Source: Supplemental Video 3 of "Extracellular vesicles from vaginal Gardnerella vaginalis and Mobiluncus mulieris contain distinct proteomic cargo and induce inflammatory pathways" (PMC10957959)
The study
The authors isolate extracellular vesicles (bEVs) from cultures of three vaginal bacteria, Lactobacillus crispatus, Gardnerella vaginalis and Mobiluncus mulieris, analyse their proteins, and test how human cervical and vaginal epithelial cells and immune cells respond to them.

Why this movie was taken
It is one of a set of live confocal movies covering each bEV type, plus a culture-medium control, on each epithelial cell type. Here the cells are the human vaginal line VK2/E6E7, stained with a Cytopainter dye (green; the structure it labels is not stated). L. crispatus bEVs stained with rhodamine B isothiocyanate (red) were added at 10^9 per dish of 2 x 10^5 plated cells. Single panel, no printed clock or scale bar. The caption gives 30 min to 1 h of exposure; the methods give one image per minute for 30 min at each of 5 locations. The file has 46 frames, so the exact time per frame is unsure.

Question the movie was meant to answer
Where is the red bEV signal relative to the green cells, and does this change during the recording?

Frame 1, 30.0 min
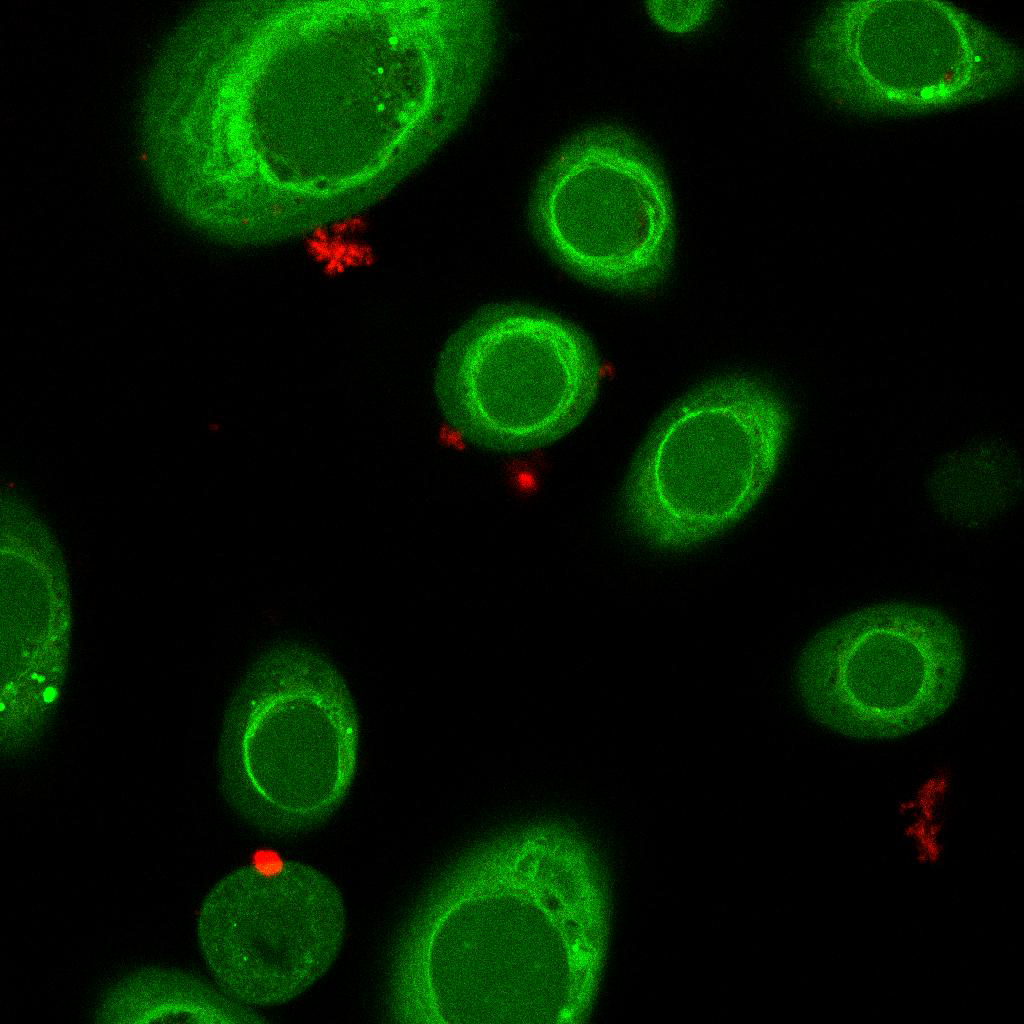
Vaginal epithelial cells of the VK2/E6E7 line are meeting vesicles shed by *Lactobacillus crispatus*, a common resident of the healthy vagina. In other work, vesicles of a related *Lactobacillus* averaged about 130 nm and were endocytosed by gut epithelial cells [PMC8253831], while *Bacillus cereus* vesicles entered by both endocytosis and membrane fusion [PMC10184354]. The experiment asks whether these vesicles stay outside, attach or enter.

The cells are sparse and mostly rounded or oval, not a sealed epithelium, so vesicles can reach nearly their whole edge. Cytopainter brightens a rim around each nucleus and, in the largest cell, layered perinuclear membranes, a pattern suggesting nuclear envelope and endoplasmic reticulum. One round cell lacks a clear nuclear rim; it may be sectioned away from its nucleus, or be unhealthy.

After about 30 min of exposure, most rhodamine signal is extracellular. It forms clumps far larger than single vesicles. The culture-medium control on the same cells has hardly any such clumps, so these are probably vesicle aggregates, though dye precipitate is not excluded. Several touch cell margins, while one lies free between cells. Faint specks lie within a few cell outlines, including a patch beside a nucleus. This could be early uptake, but one control cell also starts with a perinuclear rhodamine patch, so the pattern is not specific to vesicles. One optical section cannot prove internalisation, and dispersed single vesicles may be too dim to see.

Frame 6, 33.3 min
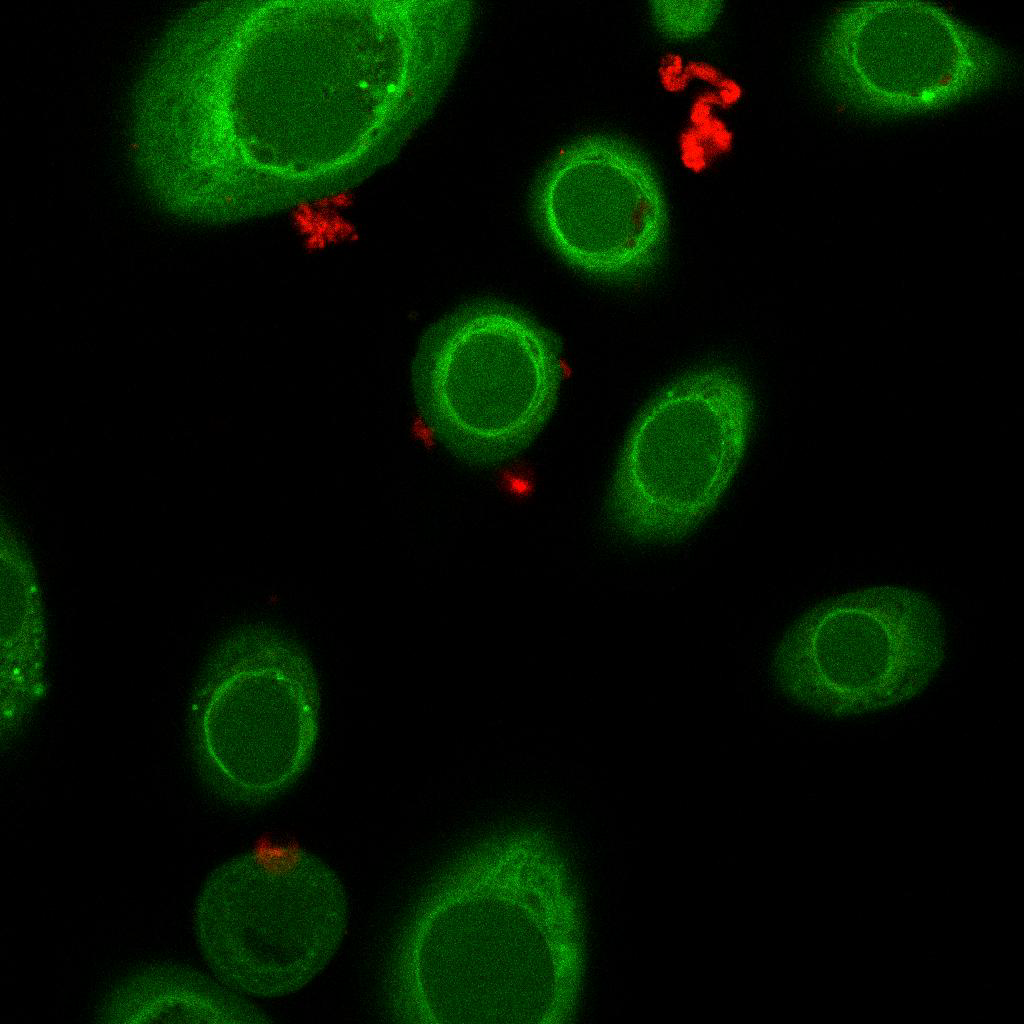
Vesicle clumps now separate into two groups: those held by cells and those carried by the medium. The free aggregate near the right-hand cell turns and leaves the field within about two minutes, as does a faint, probably floating cell. Meanwhile a larger, branched aggregate arrives between the upper cells and stays in the gap, changing shape slightly. Such quick movement suggests fluid flow rather than transport by cells.

By contrast, the clump under the largest cell and two on the central round cell travel with their cells as these shift, which supports adhesion to the surface or trapping in surface material. The third clump beside that round cell barely follows it and is probably not bound firmly.

In the upper central cell, the rhodamine patch beside the nucleus becomes clearer and sits where Cytopainter is weaker, consistent with a vesicle-filled compartment, though focal drift could also explain it. The clump on the cell without a clear nuclear rim straddled its margin from the start; it now widens as it dims, which fits an object leaving focus better than cargo spreading into cytoplasm. Cytopainter also starts to fade across all cells late in this interval, so brightness alone cannot report uptake here.

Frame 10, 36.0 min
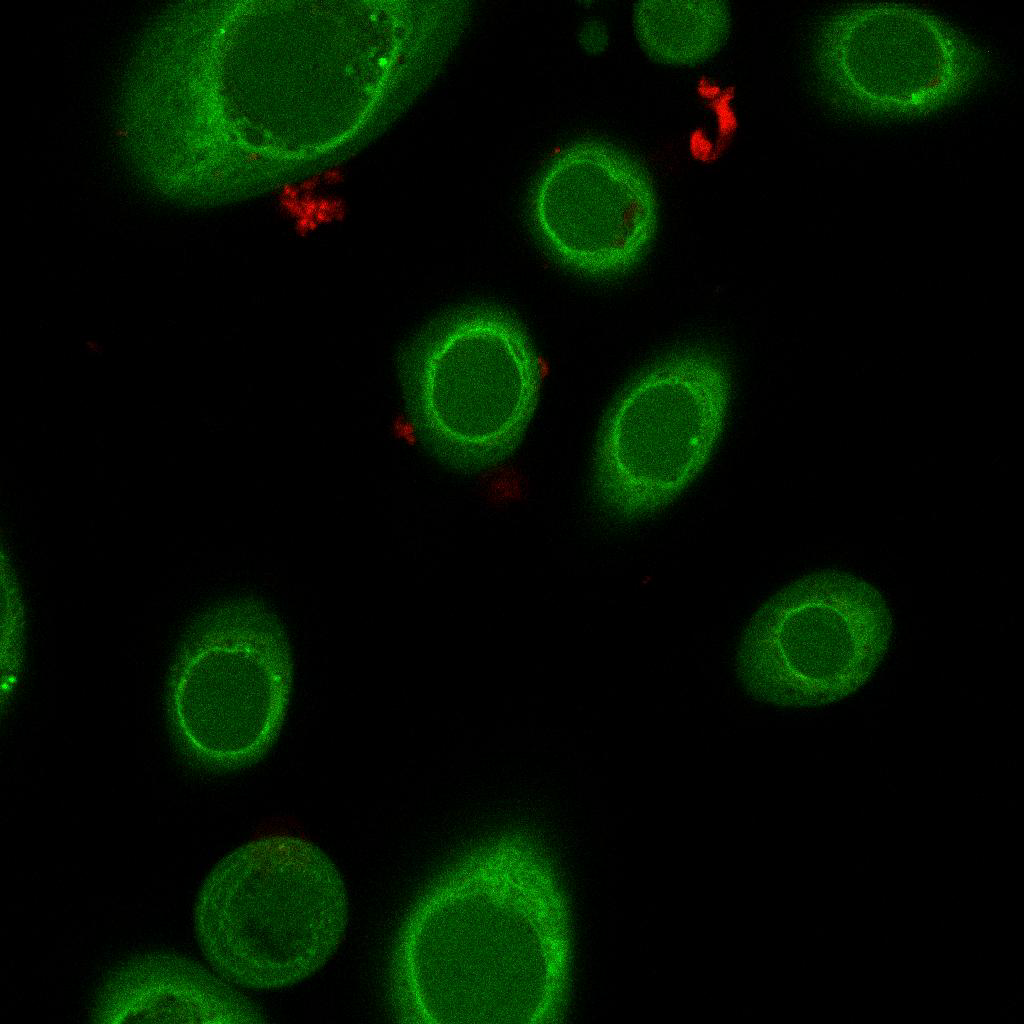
The cells keep hold of their attached vesicle clumps, with no clear new uptake. Cytopainter in every cell and rhodamine in most clumps dim together, Cytopainter reaching about 60% of its 32-min level near 34.7 min, then partly recover. Nuclear rims stay sharp throughout, so a change in light collection is likelier than dye loss or a cell response.

The clump under the largest cell and all three around the central round cell shift with their cells, so I would revise my earlier view that the third was not firmly bound. That clump fades more than its neighbours and blurs while staying in place, so it has probably also left the focal plane rather than been consumed.

The clump at the margin of the cell without a clear nuclear rim spreads into a faint ring and does not recover when the rest of the field does. No matching signal appears inside, which favours defocus of surface-attached material over uptake. The branched aggregate thins to a hook, probably through the shared dimming plus tilting or different sectioning.

The upper central cell is the best candidate for internalisation: its rhodamine patch stays beside the nucleus, where the nuclear rim bends inward. A perinuclear compartment could indent the nucleus, but vesicles pressed into the cell surface are not excluded.

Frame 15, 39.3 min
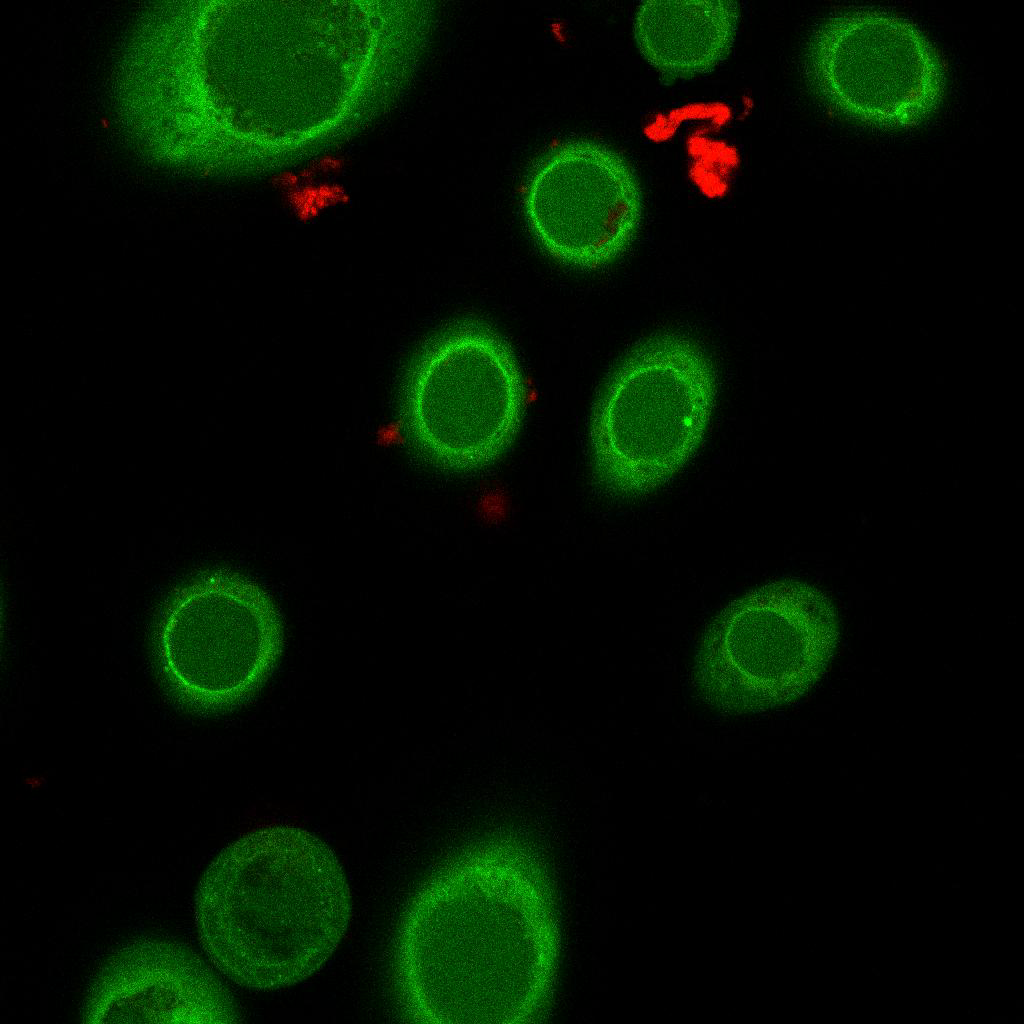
The cells still hold most of their vesicle material at the surface, and no clump visibly crosses into the cytoplasm. The clump below the central round cell sharpens and brightens, then dims again at nearly the same place, which supports my reading that it left the focal plane rather than being consumed. The branched aggregate regains a large body almost at once and later extends an arm, more likely tilting or settling than growing.

Several cells show less cytoplasm around the nucleus, and small gaps open beside the central cell's clumps. A higher section or real rounding could explain this; attachment just outside this plane remains possible.

The upper central cell carries its rhodamine patch along as it shifts, so the patch is firmly associated with it, though a deep surface fold is still possible. Meanwhile, the lower left and right cells move steadily in different directions, which whole-field drift cannot explain. They may be crawling or only loosely attached.

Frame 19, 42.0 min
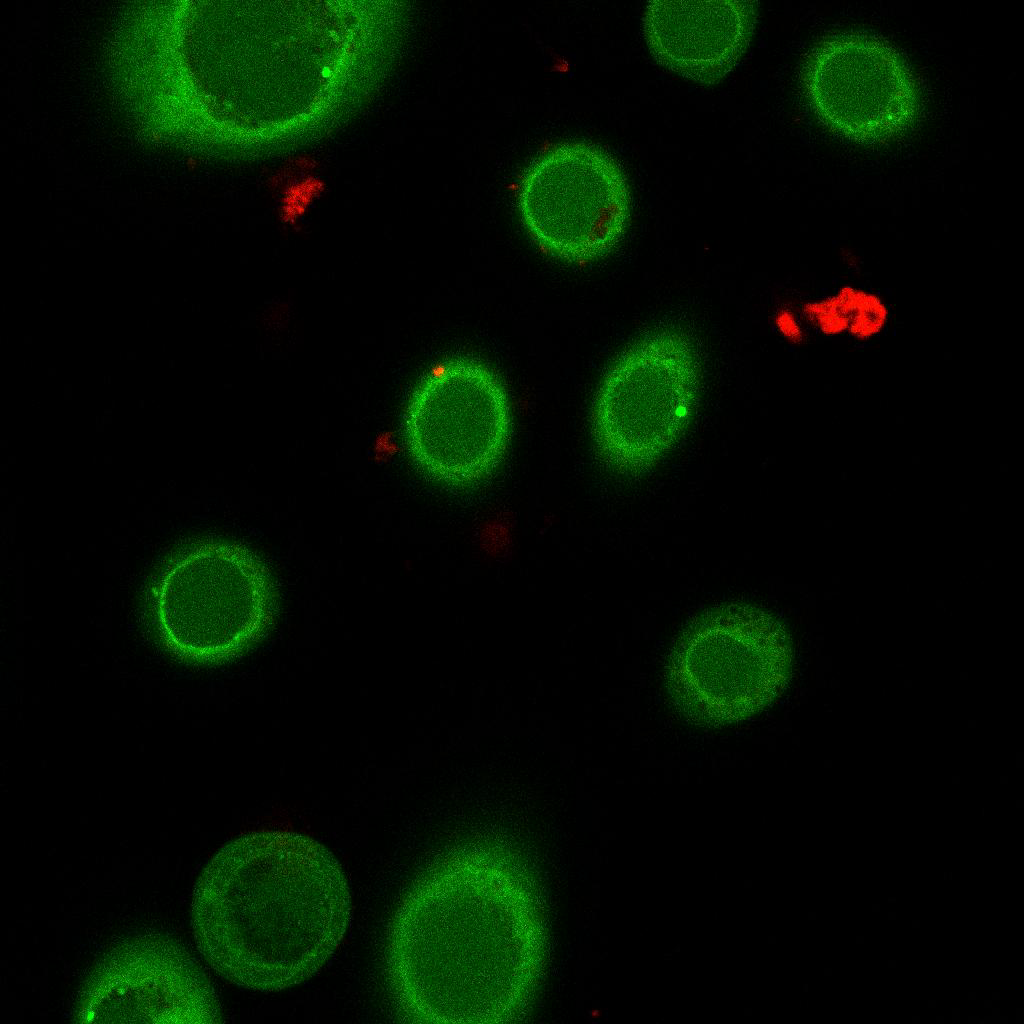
The central round cell now shows a small rhodamine spot that hints at uptake but moves the wrong way for it. The spot appears faintly over the nuclear rim at about 40 min and, while brightening over about two minutes, shifts outward through the Cytopainter-rich cytoplasm by roughly one-sixth of the cell's radius. An endocytic compartment might fill like this, but a clump on the cell's sloping upper or lower surface, brought into focus as the section rises or the cell rocks, fits better. Several cells show smaller cross-sections and this cell's right-hand clump fades out, which supports a change of depth.

The branched aggregate tumbles out from between the upper cells and drifts into the gap on their right. It was therefore never firmly held or settled there, as I had suggested. Smaller pieces pass below the largest cell within a minute without sticking.

The upper central cell keeps its rhodamine patch beside the nucleus, still in a Cytopainter-poor pocket. Brighter Cytopainter puncta in other cells lack rhodamine, so they are probably the cells' own compartments rather than vesicle cargo.

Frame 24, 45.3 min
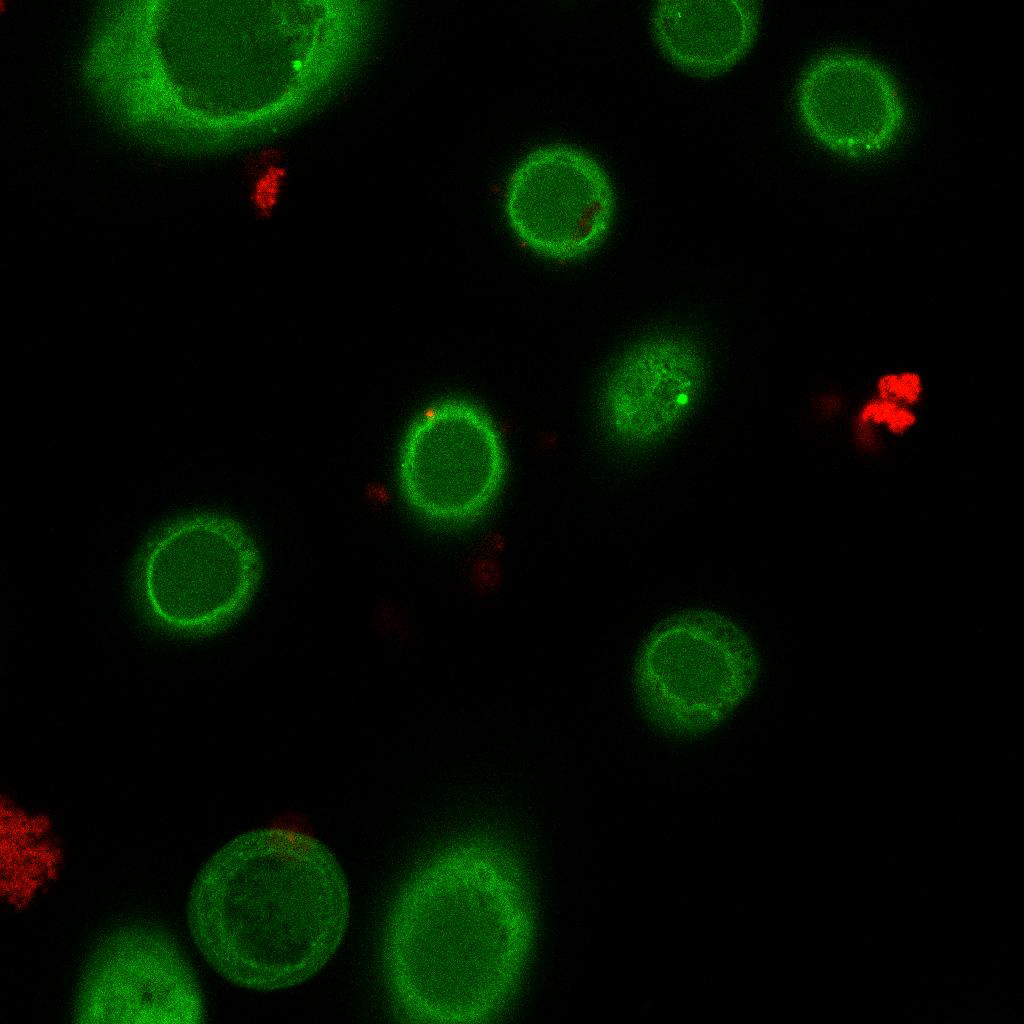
The central round cell carries its new rhodamine spot with it, so the spot is firmly associated with the cell and not passing debris. The cell moves toward the lower cells while its left-hand neighbour moves the opposite way. Relative to its cell, the spot slips back over the nuclear rim and dims at about 44 to 44.7 min, then moves out again and brightens. It makes no lasting inward progress. Being bright when outermost and dim when innermost fits a clump rocking on a curved surface through the focal plane, although a moving endosome remains possible.

The oval cell beside it loses its nuclear outline and becomes mottled while its bright punctum persists, probably because the section now grazes the top or bottom of the nucleus.

On the cell without a clear nuclear rim, rhodamine reappears near the same margin, brightens, then spreads dimly across the edge. This fits an attached clump moving through focus, although fresh material could have landed there. Medium still delivers vesicle material: a large granular aggregate arrives beyond this cell within about a minute without touching it, while small pieces pass the central cell without visibly sticking.

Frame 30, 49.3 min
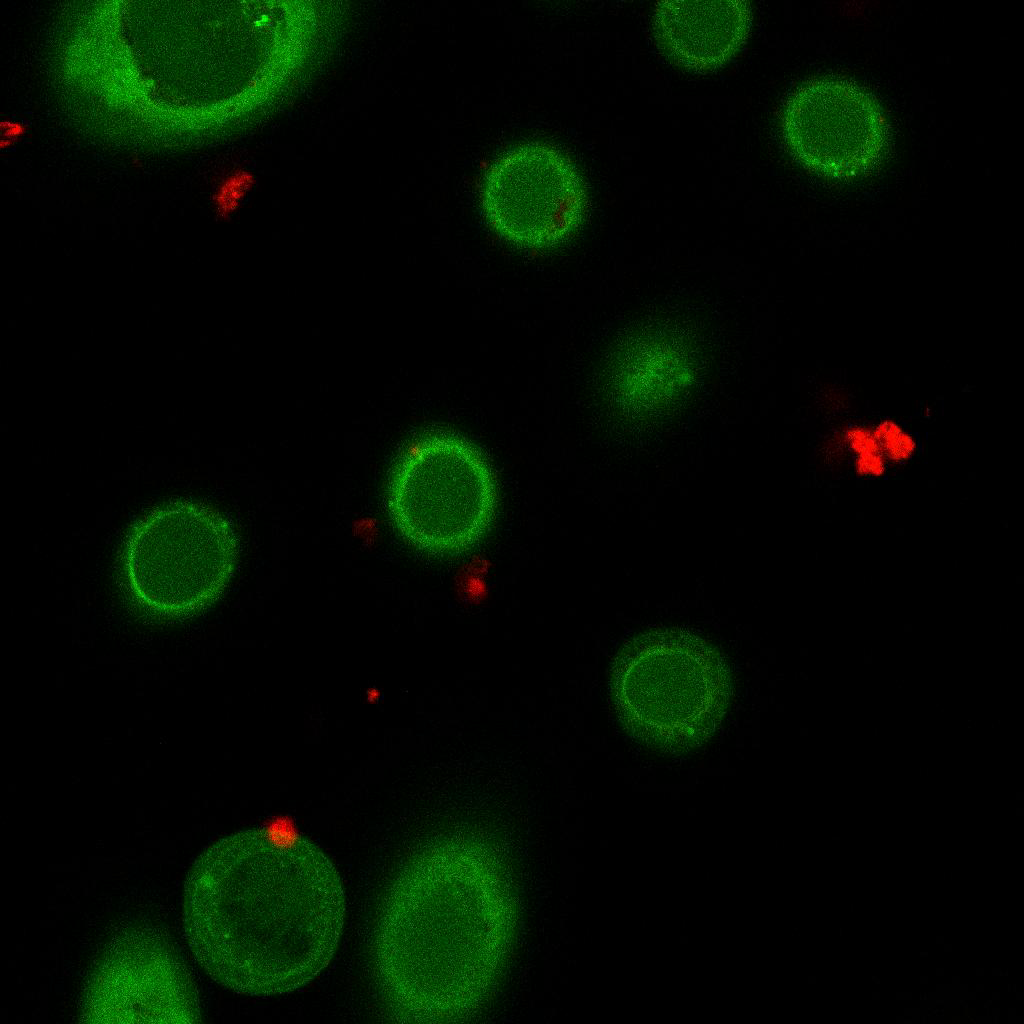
The cells still gain no clear internal vesicle cargo, and contact alone does not capture aggregates. The large granular aggregate moves into the gap above the round cell at the lower left, lingers there for over a minute while turning, then is swept past the lower cells within one frame, apparently whole. Either it never touched a membrane or its hold was too weak to resist flow.

That round cell's own clump becomes compact and bright, sitting astride the margin and bulging outward, which strengthens surface attachment over uptake. It keeps brightening after the aggregate has gone, so refocusing is likelier than transfer.

The central round cell's spot swings outward almost to the cell's visible edge at 46.7 min, where it is brightest, then back toward the nuclear rim, fading, by 48.7 min. A brief retreat that ends in fading could be mistaken for entry, but after the same to-and-fro earlier it fits a surface clump rocking with the cell. The clump below brightens while the neighbouring oval cell blurs, so depth is shifting too. The upper central cell retains its perinuclear rhodamine patch, and the largest cell's clump still travels with it across a widening gap.

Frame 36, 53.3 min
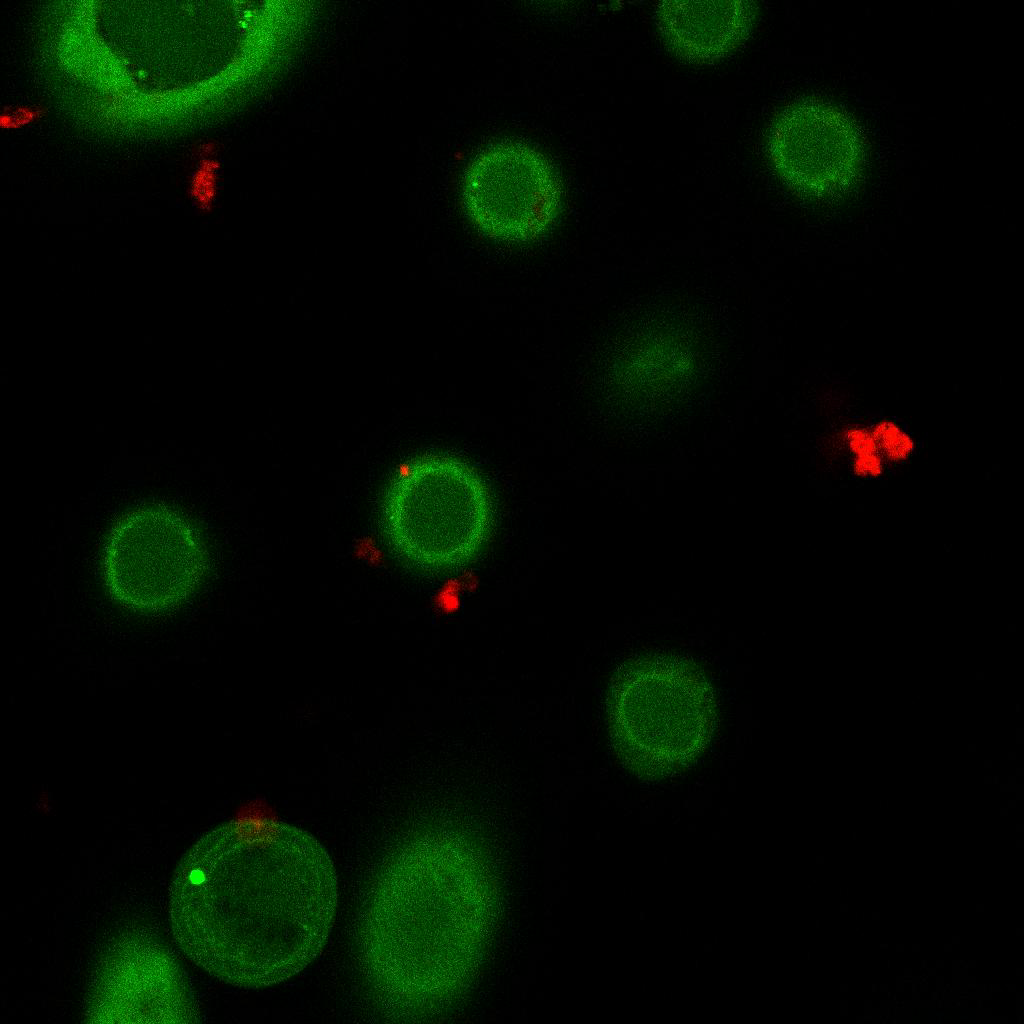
The cells hold their vesicle cargo at or near their margins, still without visible net movement inward. In the central round cell, the rhodamine spot brightens within a minute and persists while the cell shifts, staying just outside the nuclear rim. Its return makes digestion or release an unlikely cause of the earlier fading and fits its earlier to-and-fro. The clump below slides sideways relative to this cell, so it is probably loosely tethered.

The cell at the lower left brings a Cytopainter punctum into sharp view as its rhodamine clump dims to a diffuse haze. The clump also slips back round the margin by about 13 degrees while the punctum turns only about 5 degrees, so the clump probably slides or rolls on the surface as depth changes. The punctum carries no obvious rhodamine, which argues against cargo transfer. The concentric membranes inside this cell are now clearer, so my earlier reading that it lacks a nuclear rim may reflect the section.

The branched aggregate remains almost fixed while the cells shift in different directions. It has probably settled on the dish, making real cell movement likelier than stage drift.

